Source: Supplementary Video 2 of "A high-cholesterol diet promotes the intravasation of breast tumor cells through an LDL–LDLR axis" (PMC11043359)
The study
The authors ask whether a high-cholesterol diet and LDL (low-density lipoprotein) affect how breast tumor cells enter blood vessels, using mouse models and cultures of tumor cells with human umbilical vein endothelial cells (HUVECs).

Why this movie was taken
It belongs to the 2D live-imaging assay. Tumor cells (probably the human breast cancer line MDA-MB-231; the line is not named for this assay) were treated for 6 h with 100 µg/ml LDL or control solution, trypsinized, and plated on a confluent HUVEC monolayer on gelatin. Which treatment is shown is not stated. Single panel, greyscale light microscopy; no fluorescent colour, labels, clock or scale bar are seen in the two frames checked. Pictures were taken every 5 min; whether each of the 69 frames is one time point is not stated.

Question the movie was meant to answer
How do individual tumor cells behave and interact with the endothelial cells of a monolayer over time?

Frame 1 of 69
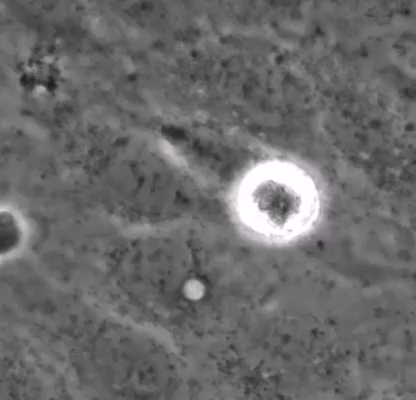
A tumor cell that has just lost its own attachments sits on a living endothelial sheet, the barrier it would have to cross to enter or leave a vessel. The HUVECs are spread thin on gelatin, so they give little phase contrast: they appear as a low, continuous carpet peppered with granules (probably mitochondria, vesicles and lipid droplets), with faint ridges that may be cell margins or thicker folds. In endothelium generally, VE-cadherin junctions anchored to actin hold neighbours together, and their tension sets how easily a gap opens. A tumor cell normally first adheres through integrins and other receptors, then flattens, probes with actin-driven protrusions, and may push between endothelial cells down to the matrix. The assay asks how individual tumor cells do this, and whether prior LDL loading changes it; the treatment here is not stated.

At this point the large tumor cell is still rounded, and its thick, near-spherical body throws a strong halo. Trypsin strips adhesion proteins and cortical tension rounds the cell, so this fits a cell not yet spread, though a mitotic cell would look similar. No protrusion is clear outside the halo, and no gap is evident in the sheet. A second round cell, probably also a tumor cell, lies partly out of view.

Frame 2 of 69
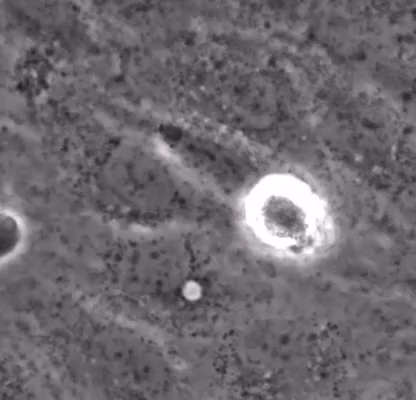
The tumor cell has broken its round symmetry and begun to push out on one side; whether this means it is engaging the endothelial sheet cannot yet be told. On the side away from the long endothelial ridge, its margin bulges, and the halo there thins and breaks up around dark, granular cytoplasm, so this edge has probably become lower and thinner while the rest of the body stays tall. The body has also shifted by about a fifth of its diameter toward that side, whereas the ridge and the second round cell have hardly moved.

Local actin polymerisation, or a pressure-driven bleb where the cortex weakened, could produce this bulge; one frame cannot separate them. The one-sidedness makes simple mitotic rounding less likely. Passive rolling could explain the shift, but less easily the new bulge.

The HUVECs remain continuous around the cell, with no visible gap. Their granules look crisper, probably from a focus change rather than a cellular response.

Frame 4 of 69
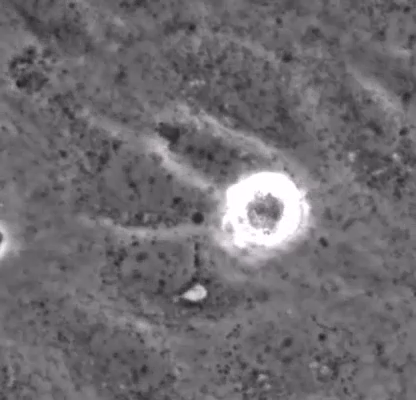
The tumor cell is working its surface without yet committing to a spreading front. The earlier bulge shrinks back and is gone within two frames, while a new granular bulge forms on the opposite lower flank, beside an endothelial ridge. Such quick loss fits a transient bleb or failed protrusion. In blebs generally, cortical myosin pressure pushes out membrane and a rebuilt actin cortex pulls it back, but rolling of a lopsided cell could also move the bulge.

The body has moved back by about a quarter of its diameter, past where it started, so its grip is probably weak. The second round cell moves the same way, mostly leaving view, while the HUVEC landmarks stay nearly in place. Medium flow could therefore contribute.

The HUVEC ridges leading toward the tumor cell have become progressively more distinct. Their margins may be thickening or contracting there, although focus could produce this too. No gap is visible.

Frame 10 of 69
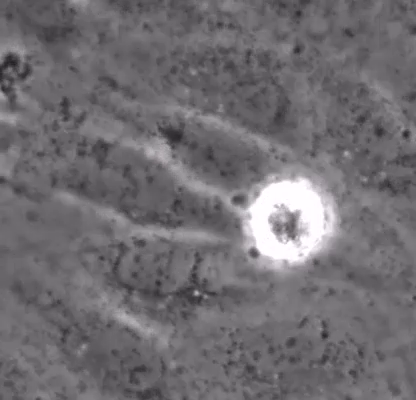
The tumor cell is still working its cortex rather than spreading. Small knobs rise and vanish on several sides of it, its outline turning angular, lobed and then peaked before ending nearly round. This short-lived, all-round activity fits blebbing, probably driven by myosin contraction in a poorly anchored cell, better than a stable actin-rich front, though short ruffles remain possible. The persistent halo shows that the body stays tall.

The cell wanders back and forth, ending about a third of its diameter farther from the endothelial ridges while nearby HUVEC landmarks hold still. It therefore moves over the sheet, through weak adhesion, drift or both.

The two HUVEC ridges pointing at the tumor cell have lengthened toward it, as if those margins were extending or being pulled taut; uncovering by the departing halo could contribute. A small refractile body over a neighbouring HUVEC shrinks to specks, perhaps a collapsing vacuole or engulfed debris. No gap opens, and nothing shows the tumor cell inserting between HUVECs.

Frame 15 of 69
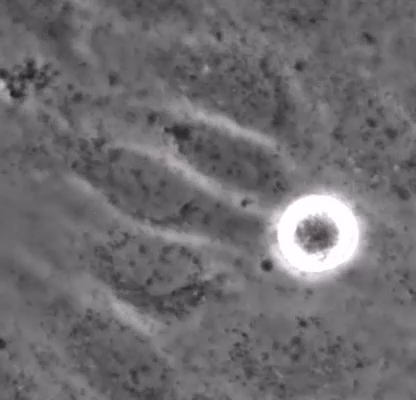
The tumor cell has stopped blebbing and settled into a smooth, tall sphere, so it is no closer to spreading. Its knobs are almost gone within one frame, and the even outline then persists. The cortex has probably become more uniformly tense, or better fastened to the membrane, so pressure no longer pushes out weak spots. The frame 2 note called mitotic rounding less likely, but this smooth sphere reopens it; no chromosomes or cleavage furrow are visible to settle it.

Its hold on the HUVECs is probably still weak: it moves about a third of its diameter farther from the ridges, in two jumps separated by a pause. With no leading edge, slipping or rolling explains this better than crawling.

The upper HUVEC ridge has become sharper and stays so, perhaps because that margin is thickening or contracting. The middle ridge seems to follow the tumor cell, but the retreating halo is probably just uncovering it. The sheet shows no clear gap.

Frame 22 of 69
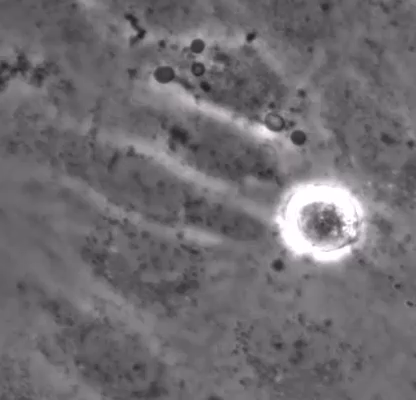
The tumor cell has left its smooth phase and is deforming its cortex again, still without spreading. It stays nearly spherical at first, then its bright outline tightens by about a tenth while small irregularities appear along its lower edge. In the latest frame it widens again, with an uneven, partly doubled margin and small knobs. Renewed cortical contraction followed by blebbing would fit, though a change in height or focus could alter its apparent size. Relapse without a cleavage furrow gives mitotic rounding no support. After an early shift, the body stays almost in place, so its grip on the HUVECs may be firmer.

The neighbouring HUVEC along the upper ridge changes abruptly: several dark, round bodies appear over and beside it within one frame, and its ridge brightens. This may be endothelial blebbing with margin contraction, an early sign of stress or rounding; settling debris is the alternative. The sheet shows no clear gap, and nothing links this response to the tumor cell.

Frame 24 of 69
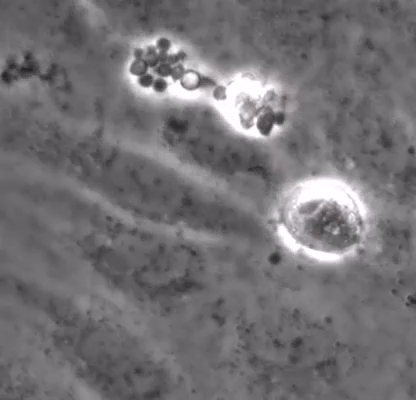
The HUVEC along the upper ridge is collapsing, most likely by apoptosis. Its flat body first draws in to a smooth, dark spindle with a bright border while blebs crowd at its ends. One frame later, the spindle has become a tall, refractile, lumpy mass, joined by a narrow neck to a cluster of round blebs. In apoptosis generally, caspases activate ROCK1, and the resulting actomyosin contraction drives shrinkage and blebbing; no death marker confirms that here. This makes settling debris, the alternative in my last note, unlikely, and the ridge's earlier sharpening may have been this cell starting to contract.

Its retreat should break junctions and could expose matrix, but neighbouring HUVECs stay spread and no clear gap is visible; they may be covering the space. The tumor cell is nearby without visible contact, so causing this death is unproven. It stays in place, while its halo thins and its granular interior looks broader, perhaps from early flattening or another transient bulge.

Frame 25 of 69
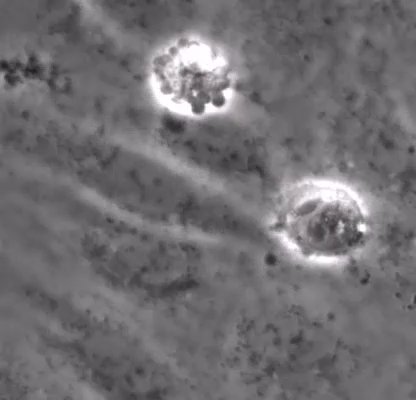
The dying HUVEC has pulled itself into one compact, blebbed ball, completing its rounding within a single frame. The neck and its two lumps are gone, and the ball lies between their former positions, nearer the bleb cluster, so the tall mass was drawn away from the tumor cell. Actomyosin contraction along the neck, once the last attachments gave way, would explain this. The cell had not broken into separate fragments, which still fits apoptosis without proving it. Flat, granular cytoplasm lies where the spindle had been, with no clear gap, so neighbours probably already cover that site.

The tumor cell now looks as if it is beginning to flatten. Its halo thins further, exposing rounded internal compartments (nucleus or vacuoles), and a small pointed projection appears on the side facing the HUVEC ridges. This favours early spreading over the transient bulge I considered earlier, though a focus change could contribute. The projection may be an actin-driven probe or a new bleb; nothing shows it entering a junction.

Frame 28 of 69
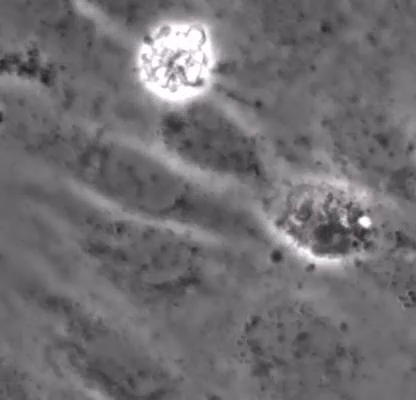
The tumor cell is now clearly flattening into the endothelial layer, and its surface no longer stands tall above it. Its halo thins gradually and then vanishes abruptly along the side toward the dying HUVEC, leaving a bright crescent only on the opposite lower margin. The body lengthens into an oval of dark granules, and its former pointed projection is absorbed into the outline. Firmer adhesion with actin-driven spreading would explain this. In MDA-MB-231 cells on HUVECs, the same change from bright to dark marked incorporation, with confocal sections showing cells spreading between endothelial cells rather than beneath them (PMC4183660). Here it could equally be spreading on top; no junction opening is visible.

The dead or dying HUVEC, still one blebbed ball, becomes more refractile and drifts about a quarter of its diameter farther from the tumor cell. A thin strand beside it, probably a retraction fibre, suggests a remaining tether. Between the two, a neighbouring HUVEC's margins sharpen, perhaps as it thickens or contracts beside the vacated site; its granular cytoplasm argues against bare matrix there.

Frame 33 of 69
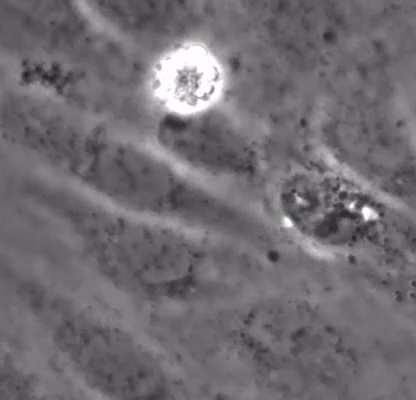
The tumor cell is now almost level with the endothelial sheet, which favours insertion among HUVECs over simple spreading on top. Its last halo fades steadily to a short, broken crescent, while a new endothelial ridge lengthens along its opposite flank. Neighbouring HUVECs probably lift or thicken their margins around it, though no junction is seen opening and its vertical position remains unknown. The cell stays almost in place and sends out no broad, fan-like front. From frame 24 the halo has taken about 45 min to fade, if each frame is 5 min, close to the 40–60 min reported for MDA-MB-231 cells incorporating into HUVEC monolayers (PMC4183660). Bright compartments become clearer inside it, perhaps vacuoles or lipid droplets revealed as the body flattens; they do not tell us whether it received LDL.

The rounded HUVEC briefly pushes out and loses a bleb, then becomes slightly smaller and smoother. It drifts back by about a quarter of its diameter as the strands beside it fade, so the remaining tethers may be letting go. Continued blebbing after so violent a collapse, with no division figure, still favours death over mitotic rounding. The adjacent HUVEC stays spread, with no obvious bare gap.

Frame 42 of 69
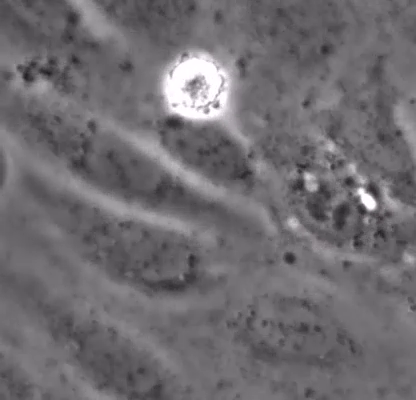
The tumor cell has gone from flattening to merging with the endothelial layer, as expected if it is inserting among HUVECs. Its round left outline softens by frame 37 and is then lost, its lower halo shrinks to faint traces, and granules spread past its upper margin, where the bordering ridge breaks up. It barely travels, so this is spreading in place, probably by low actin-driven protrusions. Two or three dark bodies separate inside it, perhaps nucleoli revealed by thinning; one compartment stays refractile. Phase contrast cannot settle its depth, no junction is seen opening, and MDA-MB-231 cells also flatten this way on bare gelatin (PMC8403985), so flattening alone does not prove entry.

The rounded HUVEC blebs strongly at first, then becomes smoother and about a twentieth narrower, keeping only small blebs and drifting slightly toward the tumor cell. Its prolonged rounding and shrinkage, without a metaphase plate or furrow, fit death.

The neighbouring HUVEC's far margin sharpens into a ridge running from the rounded cell toward the tumor cell, probably by thickening or tension. The sheet still shows no clear gap.

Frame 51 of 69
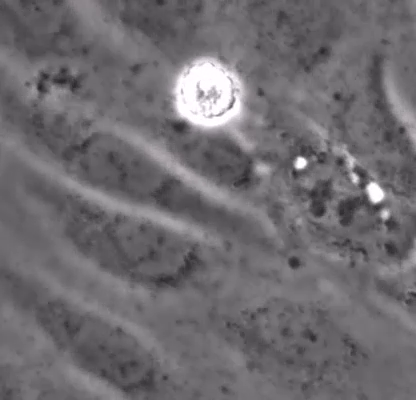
The tumor cell is now settling within the endothelial layer, still spreading a little but not migrating. The ridge along its lower flank fades and breaks up from about frame 45, and granular cytoplasm reaches past where it stood. The raised border has therefore probably flattened, which fits further insertion among HUVECs, though overlap on top is not excluded. The dark bodies stay close together, and around frames 44–46 a smooth, rounded contour encloses them with the coarse granules outside, supporting the earlier reading of nucleoli in a flattened nucleus. An elongated bright compartment rounds into a compact sphere between frames 43 and 44 and then persists; a swelling vacuole or a rounding lipid-rich body could do this, and it does not reveal LDL treatment.

The rounded HUVEC loses its remaining distinct blebs by frame 45 but stays tall and refractile, with no furrow or fragments. Its contractile phase has probably subsided, whereas the persistent brightness suggests that its membrane has not yet ruptured. From about frame 47 it begins to drift toward the tumor cell, by roughly a fifth of its diameter. It neither respreads nor detaches, so death remains likely but unconfirmed. The surrounding HUVECs stay spread, with no clear gap.

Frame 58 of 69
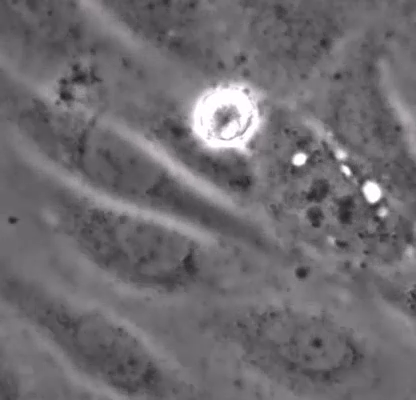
The rounded HUVEC is being carried across the living sheet toward the tumor cell, while the tumor cell stays settled. The rounded cell drifts steadily by more than a third of its diameter, along a bright strand that ends as a small pointed foot on its leading side. A dark clump of debris lying on the sheet beyond it shifts a similar distance over the same frames, mostly along the sheet rather than toward the tumor cell, while HUVECs farther away hold still. Movement of the cells underneath is therefore at least as good an explanation as a shortening tether, and the foot may be a neighbour's ridge under the halo. Small blebs return at its margin and a dark, granular centre emerges, perhaps as contents condense or the body lowers. Its bright rim argues against rupture, and death remains likely but unproven. It has not clearly reached the tumor cell.

Within the tumor cell, one two-lobed dark body draws into a bar by frame 55, then parts into two by frame 57. If these are nucleoli, they are rearranging in a flattened nucleus, but phase contrast cannot confirm it. The bright compartments persist.

A HUVEC below now shows a clear nucleus and nucleolus, probably through thinning or focus. No gap is evident.

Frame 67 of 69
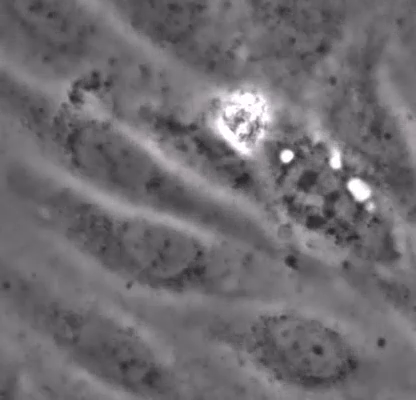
The dying HUVEC balloons, and its surface membrane is probably failing after hours as an intact, rounded body. It bulges away from the tumor cell at frame 61 and exposes vesicles; one frame later the smooth refractile rim has given way to a crumpled core, about a quarter narrower, beside a thin-walled, low-contrast blister. The blister then fades, leaving a pointed remnant. Uncleared apoptotic cells in culture typically swell and balloon in this way as they pass into secondary necrosis (PMC5216131); respreading fits poorly, because no lasting flat margin forms. The core stays refractile, so complete lysis is not shown, and without a death or membrane-integrity marker the route remains unproven.

The remnant and the tumor cell edge closer, but contact is not clear. The tumor cell looks more compact by frame 67, with coarser granules and a more distinct lower margin, so it may be contracting slightly or repositioning within the layer. Its dark bodies become angular and sit beside clear rounded spaces; nucleoli in a lobed or deforming nucleus and cytoplasm packed between vacuoles are both possible. Two small refractile compartments merge or overlap. Nearby HUVECs remain spread, with no evident gap.

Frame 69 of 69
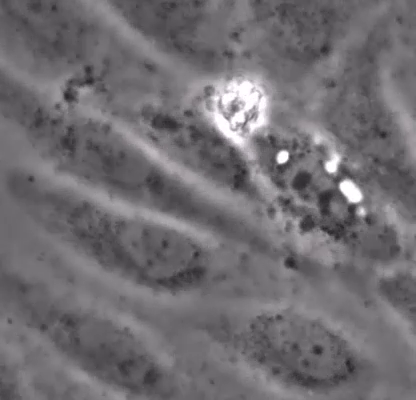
The tumor cell ends the movie embedded in or closely overlapped with the endothelial layer, still reshaping in place. Its granular cytoplasm broadens toward the dead or dying HUVEC, and its refractile compartments shift the same way by less than a tenth of the cell's length, while the nucleolus of a HUVEC below stays put. A pale ridge sharpens along this flank, running from the remnant's pointed foot between the tumor cell and the adjacent HUVEC. It is probably a thickened margin or shared border, but phase contrast cannot show whose membrane it is or whether the tumor cell lies beneath it.

The HUVEC remnant moves slightly, by less than a fifth of its diameter, away from the tumor cell, while its foot stays drawn out toward the ridge, so it is probably still tethered. It remains strongly refractile, whereas fully lysed cells usually turn phase-dark; a partly intact corpse is therefore likely even after its blister has collapsed. Surrounding HUVECs stay spread with no evident gap, and nothing shows that the tumor cell caused this death.

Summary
A tumor cell plated on endothelium must adhere, flatten and breach or slip past junctions that hold HUVECs together. If each frame is one 5-min time point, the movie lasts about 5 h 40 min. For nearly two hours (frames 1–22), the tumor cell stays tall and refractile, alternating between short-lived cortical bulges, probably blebs, and a smooth sphere, while shifting over the sheet. From frames 23–25 (about 2 h) it begins flattening. By frame 28 (2 h 15 min) its halo is largely lost, and by frame 42 (3 h 25 min) it has merged optically with the layer, where it keeps reshaping without migrating far. This fits insertion among HUVECs, probably through firmer adhesion and actin-driven spreading.

Meanwhile, a neighbouring sheet cell, probably a HUVEC, contracts, blebs and rounds up (frames 22–25). It stays refractile for about three hours, drifts over the sheet, then balloons and crumples (61–63). It is probably dying by apoptosis followed by membrane failure, while surrounding cells remain spread with no clear gap.

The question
The movie answers the question partly. It shows one tumor cell's sequence clearly: rounded and blebbing (frames 1–22), flattening nearly in place (23–28), then merging with the endothelial layer (33–42) and remaining there to frame 69. Intercalation is the likeliest interpretation: MDA-MB-231 cells on HUVECs turn from bright to dark in 40–60 min as they spread between endothelial cells (PMC4183660). But these unlabelled images show neither the junctions nor the cell's depth, and such cells also flatten on bare gelatin (PMC8403985), so spreading on top remains possible. HUVECs probably reshape their margins around it, and no lasting gap appears. The nearby cell's collapse (22–25) overlaps in time with the start of flattening, but contact and cause are not shown. One cell, with unstated treatment, cannot reveal any LDL effect.

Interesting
1. A sheet cell collapses just as the tumor cell starts to flatten. Lost junctional tension or exposed matrix might have eased entry, or the timing may be chance. In the companion movie, Video 1, two tumor cells flatten without a visible collapse beside them, so collapse is not required. In the reverse direction, incorporating MDA-MB-231 cells can force HUVECs to detach and round up (PMC4183660), but here the collapse is under way before flattening is obvious. Collapse is certain; apoptosis is likely; a causal link is speculative. The collapsing cell could even be an earlier-inserted tumor cell. Label both cell types, add caspase-3/7 and membrane-integrity reporters, and laser-ablate single HUVECs near attached tumor cells.

2. The tumor cell waits about two hours, blebbing, before flattening quickly. The two cells in Video 1 also wait, losing half their halo at about 1 h 50 min and 2 h 50 min. Recovery of adhesion proteins after trypsin could set this delay. The sequence is clear, the mechanism a guess. Compare enzyme-free detachment, integrin-blocking antibodies and ROCK inhibition, with live actin imaging.

3. Refractile bodies persist inside the flattened tumor cell, and one rounds up between frames 43 and 44. They could be lipid droplets, vacuoles or engulfed debris. Their persistence is clear, their identity unknown, and they do not indicate treatment. Use neutral-lipid and lysosome dyes with fluorescent LDL, in treated and control cells.

